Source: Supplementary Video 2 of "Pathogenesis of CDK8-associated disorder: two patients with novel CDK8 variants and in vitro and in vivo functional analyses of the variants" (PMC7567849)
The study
The authors report two patients with de novo missense variants in the kinase domain of CDK8. They test the variants in kinase assays and by mRNA injection into zebrafish, and separately treat zebrafish with Senexin A, a chemical inhibitor of Cdk8 and its paralogue Cdk19.

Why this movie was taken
It is one of two videos cited for the inhibitor experiment, in which Senexin A-exposed fish (2 µM) are compared with controls. The caption does not say which is which; from the order, this is probably the Senexin A-treated fish, but that is not certain. A single live zebrafish is seen from the side, head to the left, in one panel of colour transmitted light. No fluorescent marker is mentioned; dark and yellow colours are presumably natural pigment. The age at filming and the frame interval are not given, and no clock is printed. A small scale bar at lower left appears to read 100 µm, with its label reversed, so the image may have been flipped or rotated.

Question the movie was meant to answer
What do the heart and blood circulation look like in this fish?

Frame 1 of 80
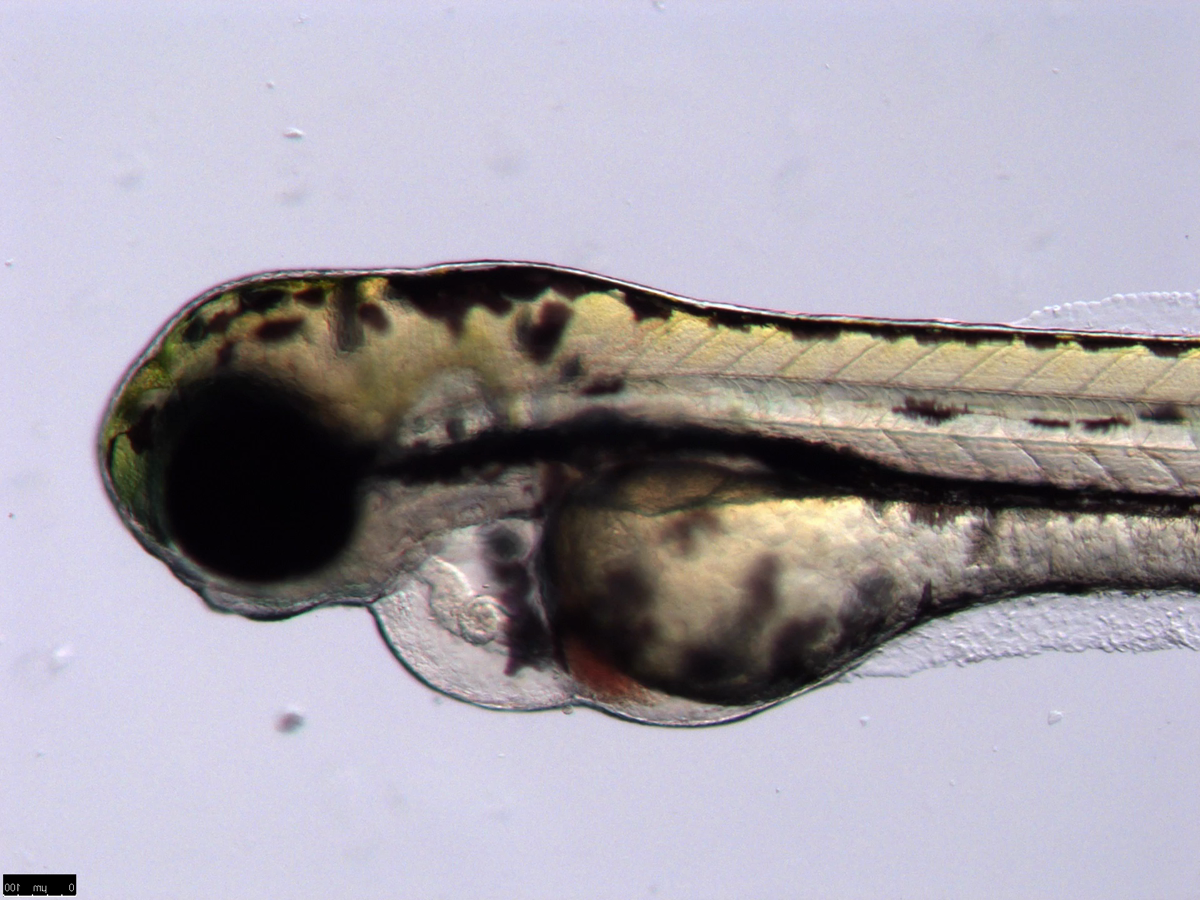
A zebrafish heart is a two-chambered pump in series. Venous blood crosses the yolk in the common cardinal veins, enters the atrium through the sinus venosus, passes to the ventricle, and leaves through the outflow tract to the pharyngeal arches and dorsal aorta. Cdk8 and Cdk19 belong to the Mediator kinase module, which tunes transcription, so inhibiting them could disturb how the heart is built as well as how it works. The movie tests whether this heart contracts and moves blood.

The larva is probably about three days old, judging by its dense melanophores, yellow xanthophores and large remaining yolk. Its trunk is straight and its somites are regular, so development has not failed generally. The pericardial cavity, however, is distended with clear fluid, and the heart within it is a small, narrow, pale structure ending in a rounded portion, whose chamber identity is uncertain. This fits pericardial oedema with a poorly expanded, perhaps incompletely looped heart. Red blood has collected on the front underside of the yolk, near the venous inflow, while the heart looks almost colourless. Erythrocytes have therefore formed, and more of them lie on the venous side than one would expect if all returning blood entered the heart promptly. A single frame cannot show beating or flow, so it cannot tell whether blood is circulating past this collection, and treatment with Senexin A is likely but unconfirmed.

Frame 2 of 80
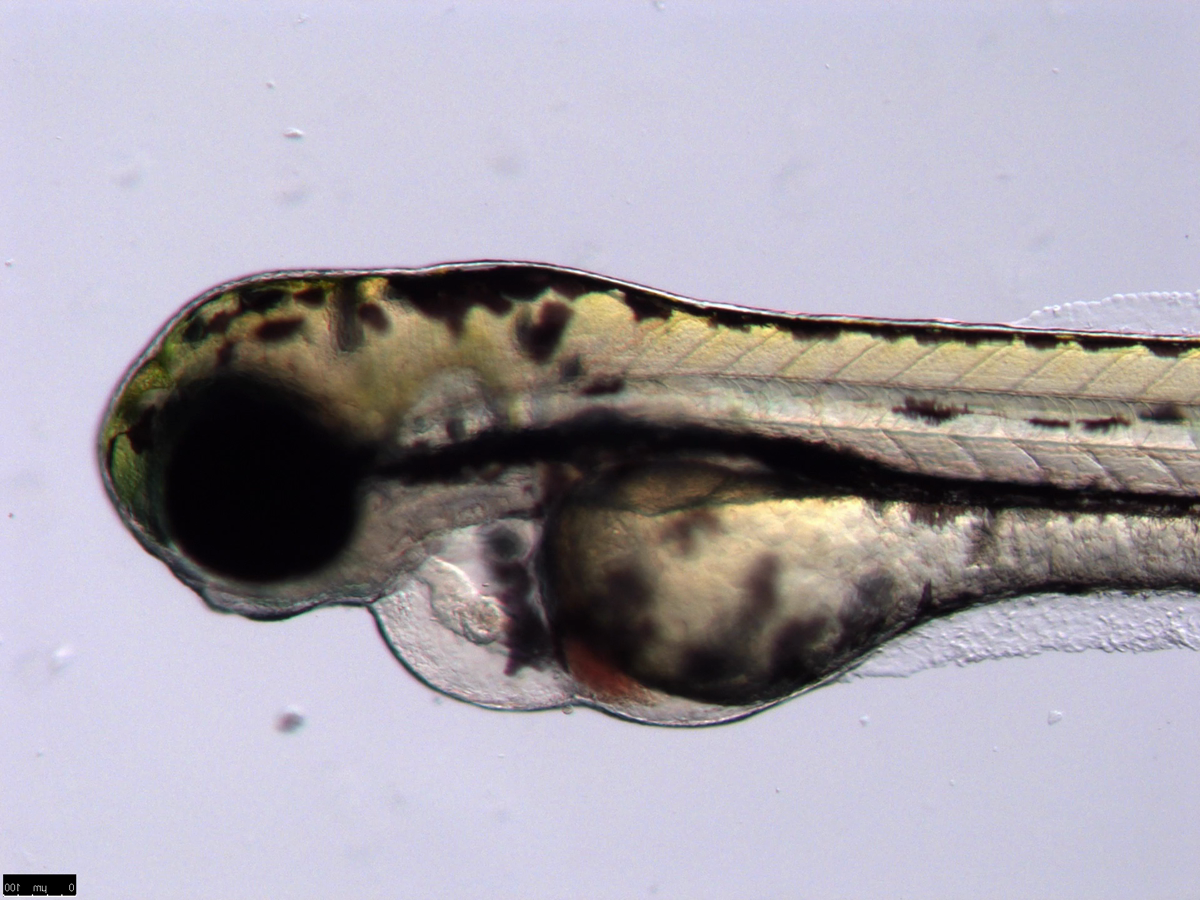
The heart muscle is active. Between these frames the small, pale heart changes shape while the head, yolk and pericardial wall stay in place, so the movement comes from the heart itself. The rounded end, which had looked like a thick ring around a small lumen, loses some of that clear outline, and the waist joining it to the upper segment becomes less distinct. Cardiomyocytes are probably starting to relax, which would mean that electrical excitation and the sarcomeres still work at least partly. Two frames cannot give the phase or rate of the beat, and some of the change may be the heart twisting through the focal plane.

A slight haemoglobin tint appears in the rounded end but not in the upper segment, as if the chamber nearer the venous side were the first to receive a few cells. The change is small enough to need later beats to confirm it. The red collection on the yolk keeps its outline and position, which only says that its total content has not changed; its cells could still be moving.

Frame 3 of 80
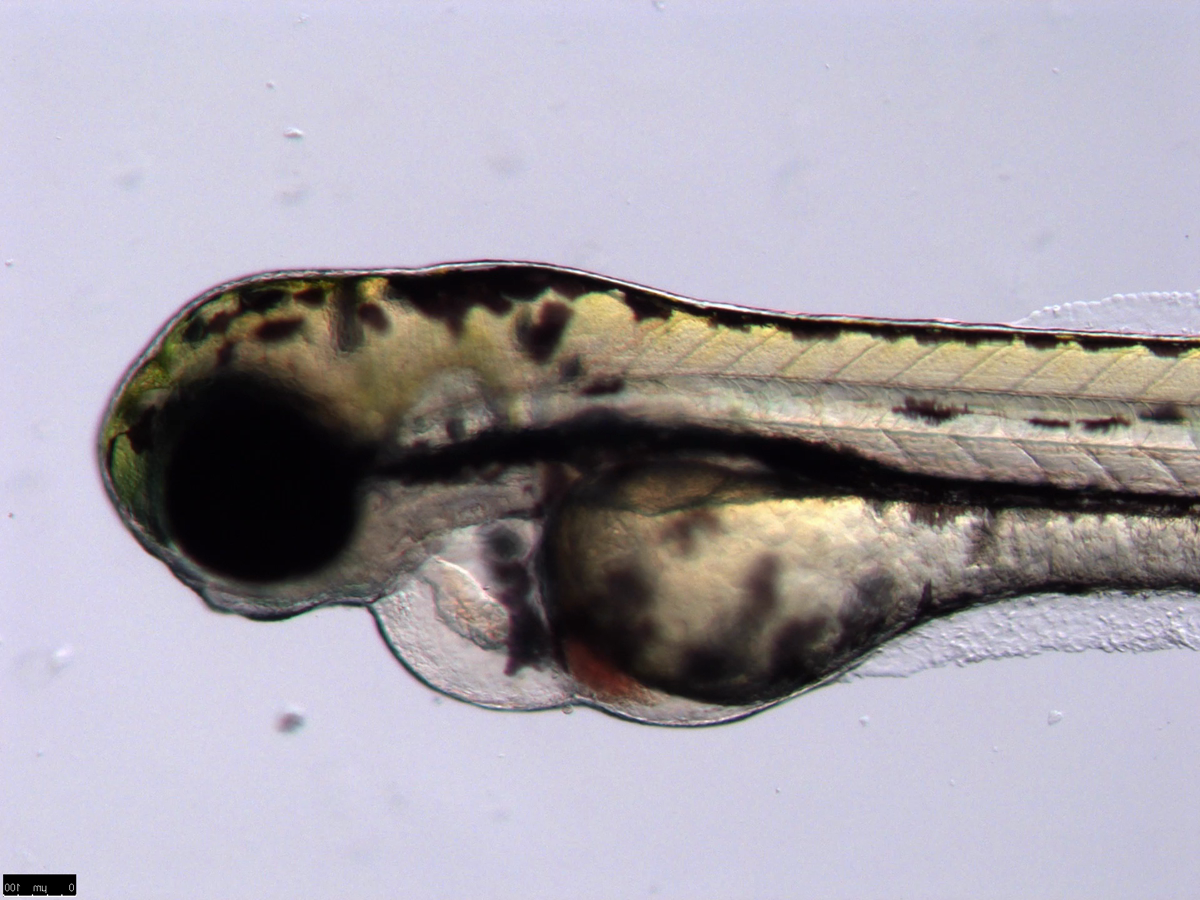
The heart now appears to be relaxing and taking in a little blood. In the previous frame it was a narrow upper segment joined by a waist to a rounded end; now the waist has gone, and the heart is one broader, continuous sac running from below the jaw toward the yolk. A faint haemoglobin tint, earlier confined mostly to the rounded end, extends up through its middle. The widening segment, which lies toward the outflow side, is probably the ventricle in diastole, receiving cells from the chamber behind it, though rotation of the heart could add to the change. Some erythrocytes probably do enter it, so inflow is not completely blocked.

Blood is also moving beyond the heart. Under the notochord, the erythrocyte pattern in the dorsal aorta shifts tailward by about 40 µm between the two frames, and in these first frames the pattern in the cardinal vein below it moves toward the head. Those are the normal directions, so this heart is sustaining a circuit. The tint in the heart is still much weaker than in the collection on the yolk, which keeps its outline, so a small stroke volume fits better than arrest.

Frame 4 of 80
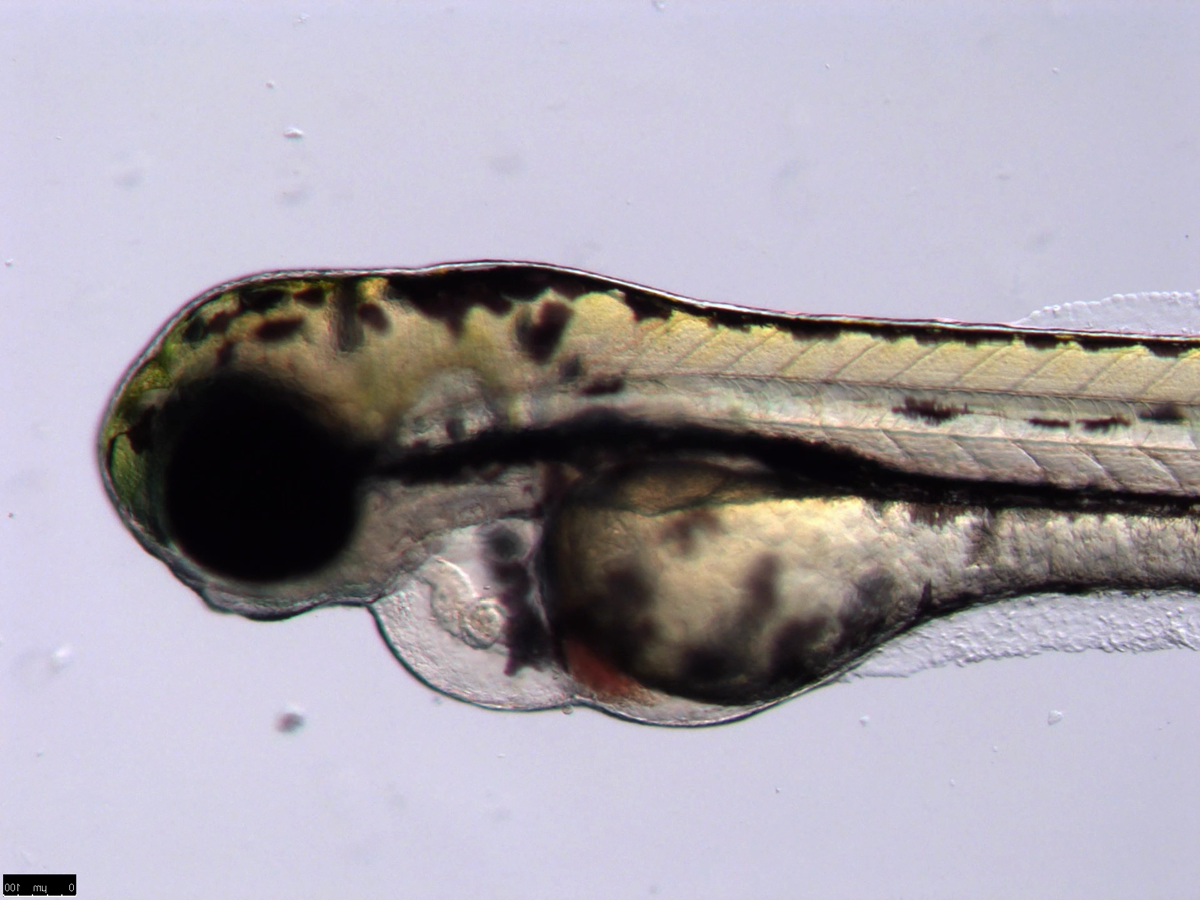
The heart has contracted again, and its return to a shape close to that of the first frame makes repeated beating more likely than a single twitch or drift. The broad sac of the previous frame has drawn in to a slender upper segment, and the waist and compact rounded end have reappeared. That end again looks like a thick ring around a small lumen, as expected if shortening cardiomyocytes thicken the wall and squeeze the cavity, although viewing a bend in the tube end-on could add to the ring.

The faint haemoglobin tint that ran through the sac has mostly gone. The rounded end has paled most, while the upper segment keeps a little more of it, as expected if the rounded chamber empties into the upper one before the upper one finishes ejecting. Erythrocytes in the dorsal aorta continue tailward over these frames, so at least part of the displaced blood probably leaves through the outflow tract, although some backflow cannot be excluded. The collection on the yolk is unchanged in outline. Beat rate cannot be judged without the frame interval.

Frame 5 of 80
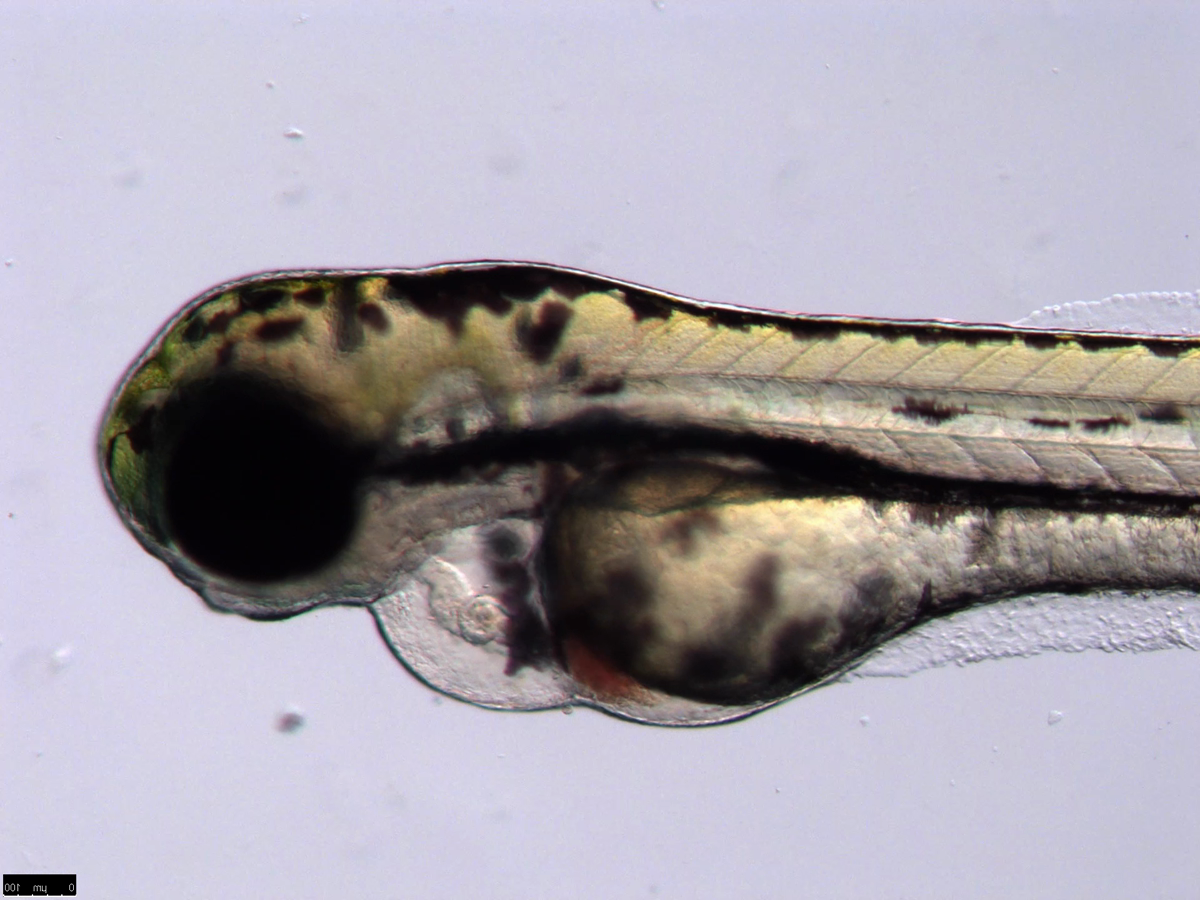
The heart stays contracted over this interval, but its two ends are at different points of the beat. The upper segment loses the last of its haemoglobin tint and stays at its narrowest, so it is probably completing its ejection. The rounded end keeps its position and ring-like look, and its small lumen regains a faint tint, so it has probably begun to refill from the venous side.

This alternation fits a two-chambered heart in which the rounded part is the atrium and the upper part the ventricle: one relaxes and fills while the other is still emptied. The tint changes are small, and slight twisting of the heart could contribute, so the reading needs repetition in later beats.

The collection on the yolk has not shifted, so any cells entering the heart are too few to alter it, or reach it by another route, such as directly from the cardinal veins.

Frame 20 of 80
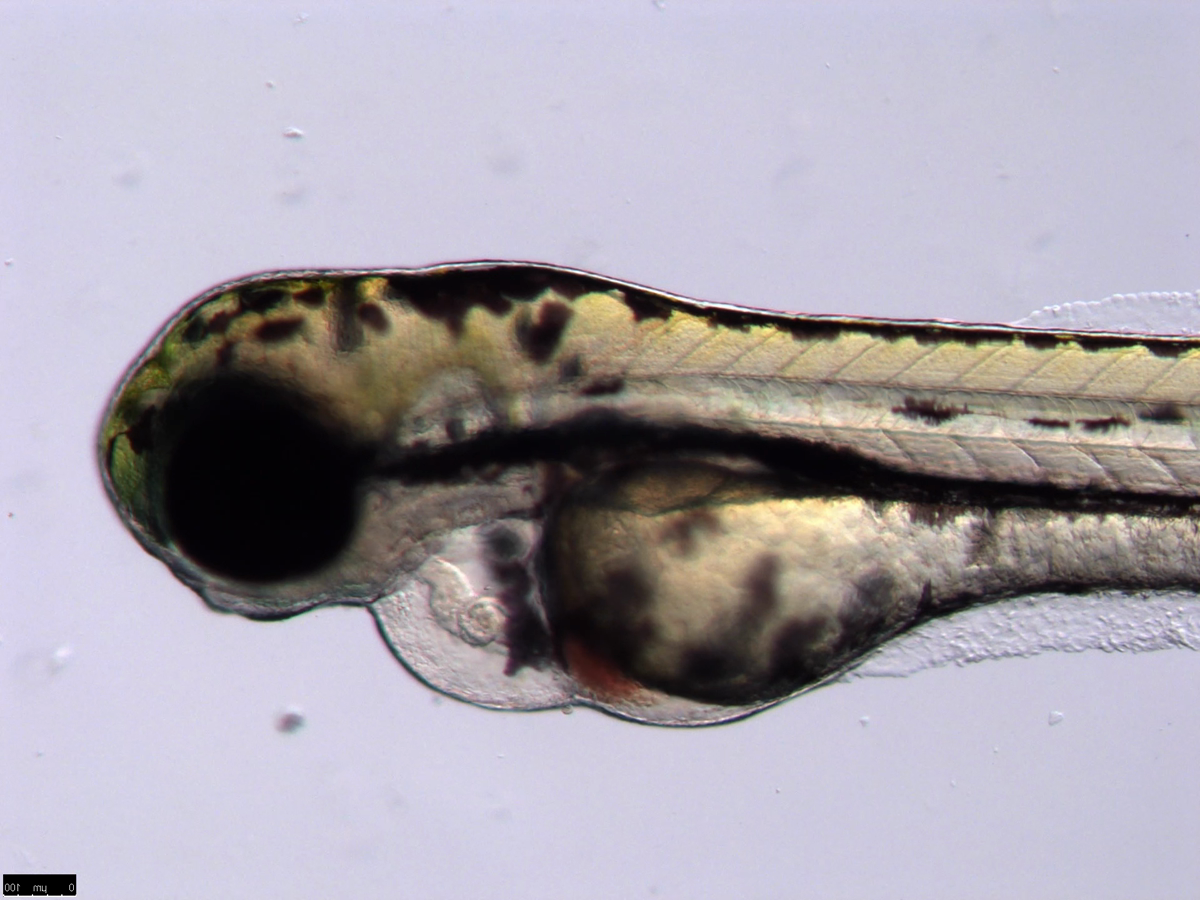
The heart keeps beating regularly, with no sign of failing or recovering; it has opened five times so far, once every four frames. In the latest beat, the rounded end first loses its ring-like outline and gains a haemoglobin tint. The tint then spreads into the upper segment as the heart opens into a broad sac, and by the current frame the heart has drawn back to a slender upper segment, a waist and a pale ring. Excitation and contraction are therefore rhythmic and probably coordinated, with a few erythrocytes passing from an atrium-like rounded end to the ventricle.

The circulation runs throughout these beats. Erythrocytes travel tailward in the dorsal aorta, typically about 40 µm per frame, and return headward in the cardinal vein at a steadier 26 µm or so per frame. Output is thus real and forward. By contrast, the blood on the yolk barely moves: streaks at its edge can be recognised from frame to frame. The pericardial cavity is just as distended. The fault looks like a small stroke volume with slow blood beside the inflow, perhaps in a malformed heart, rather than absent contraction or absent flow. Without the frame interval, the true heart rate and speeds per second remain unknown.

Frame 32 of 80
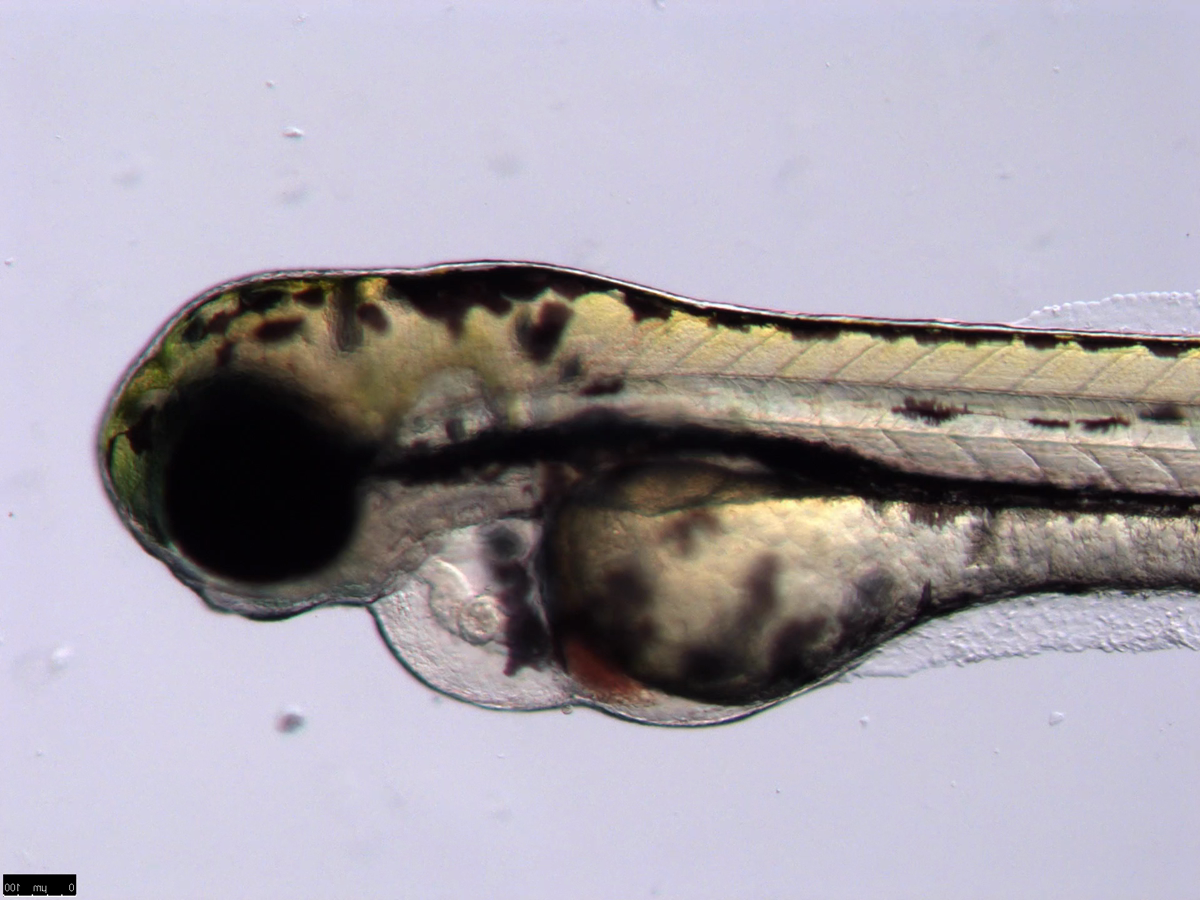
The heart is in a steady state: it keeps beating with about the same shape change, and neither its contractions nor the congestion beside its inflow has visibly changed. It opens three more times, once after three frames instead of four. In the latest beat, tint gathers in the rounded end, the heart opens into a broad sac with tint in both segments, and then the rounded end pales while the upper segment still holds some tint; in the current frame both are pale again.

The rounded end thus both fills and empties ahead of the upper segment, the order expected of an atrium feeding a ventricle. With so few frames per beat a small backflow could escape notice, but the trunk vessels show that net flow is forward: erythrocytes continue tailward in the dorsal aorta and headward in the cardinal vein.

The collection on the yolk and the pericardial oedema persist. Continued beating is not clearing that side pocket of blood, although it keeps blood going round the rest of the body. Reduced, not absent, output remains the likeliest explanation.

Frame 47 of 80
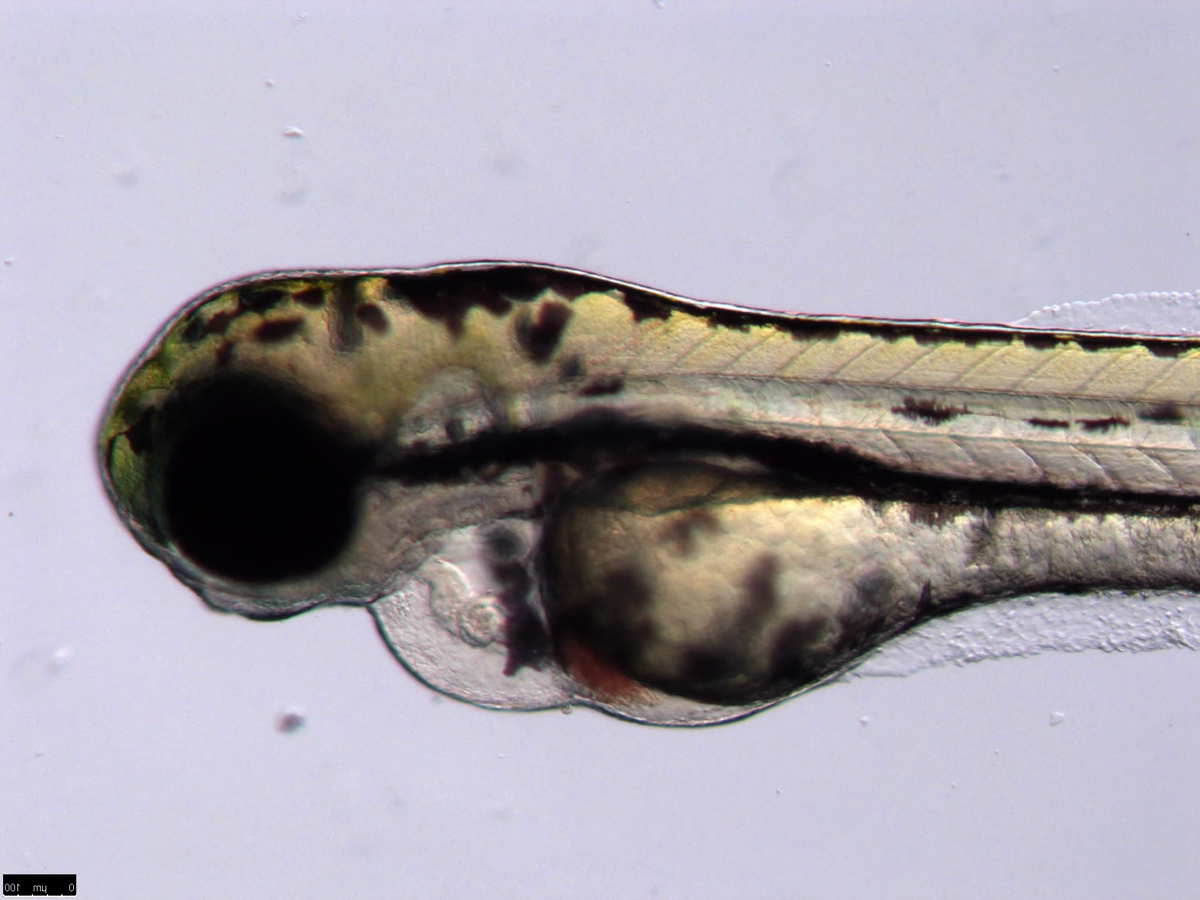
The heart is still in the same steady state, contracting at a similar extent with no sign of tiring, arrest or recovery. Its contracted form again matches the earlier one, with a slender upper segment and a pale, thick-walled ring, so cardiomyocyte shortening and relaxation remain reproducible over four more beats.

In the latest beat, the haemoglobin tint strengthens in the rounded end before the whole heart opens into a broad tinted sac, then nearly disappears as both segments contract. The rounded, atrium-like chamber has filled first in nearly every beat so far, which supports sequential activation of atrium and ventricle.

Flow in the trunk is unchanged: blood passes tailward in the dorsal aorta and returns headward in the cardinal vein at about 26 µm per frame. At the edge of the collection on the yolk, the same streaks of cells persist over many frames and creep by roughly 1 µm per frame or less. That blood is therefore nearly stagnant while the trunk circulation runs. The repeated pale contraction suggests that few erythrocytes are handled per beat, consistent with a low but maintained output.

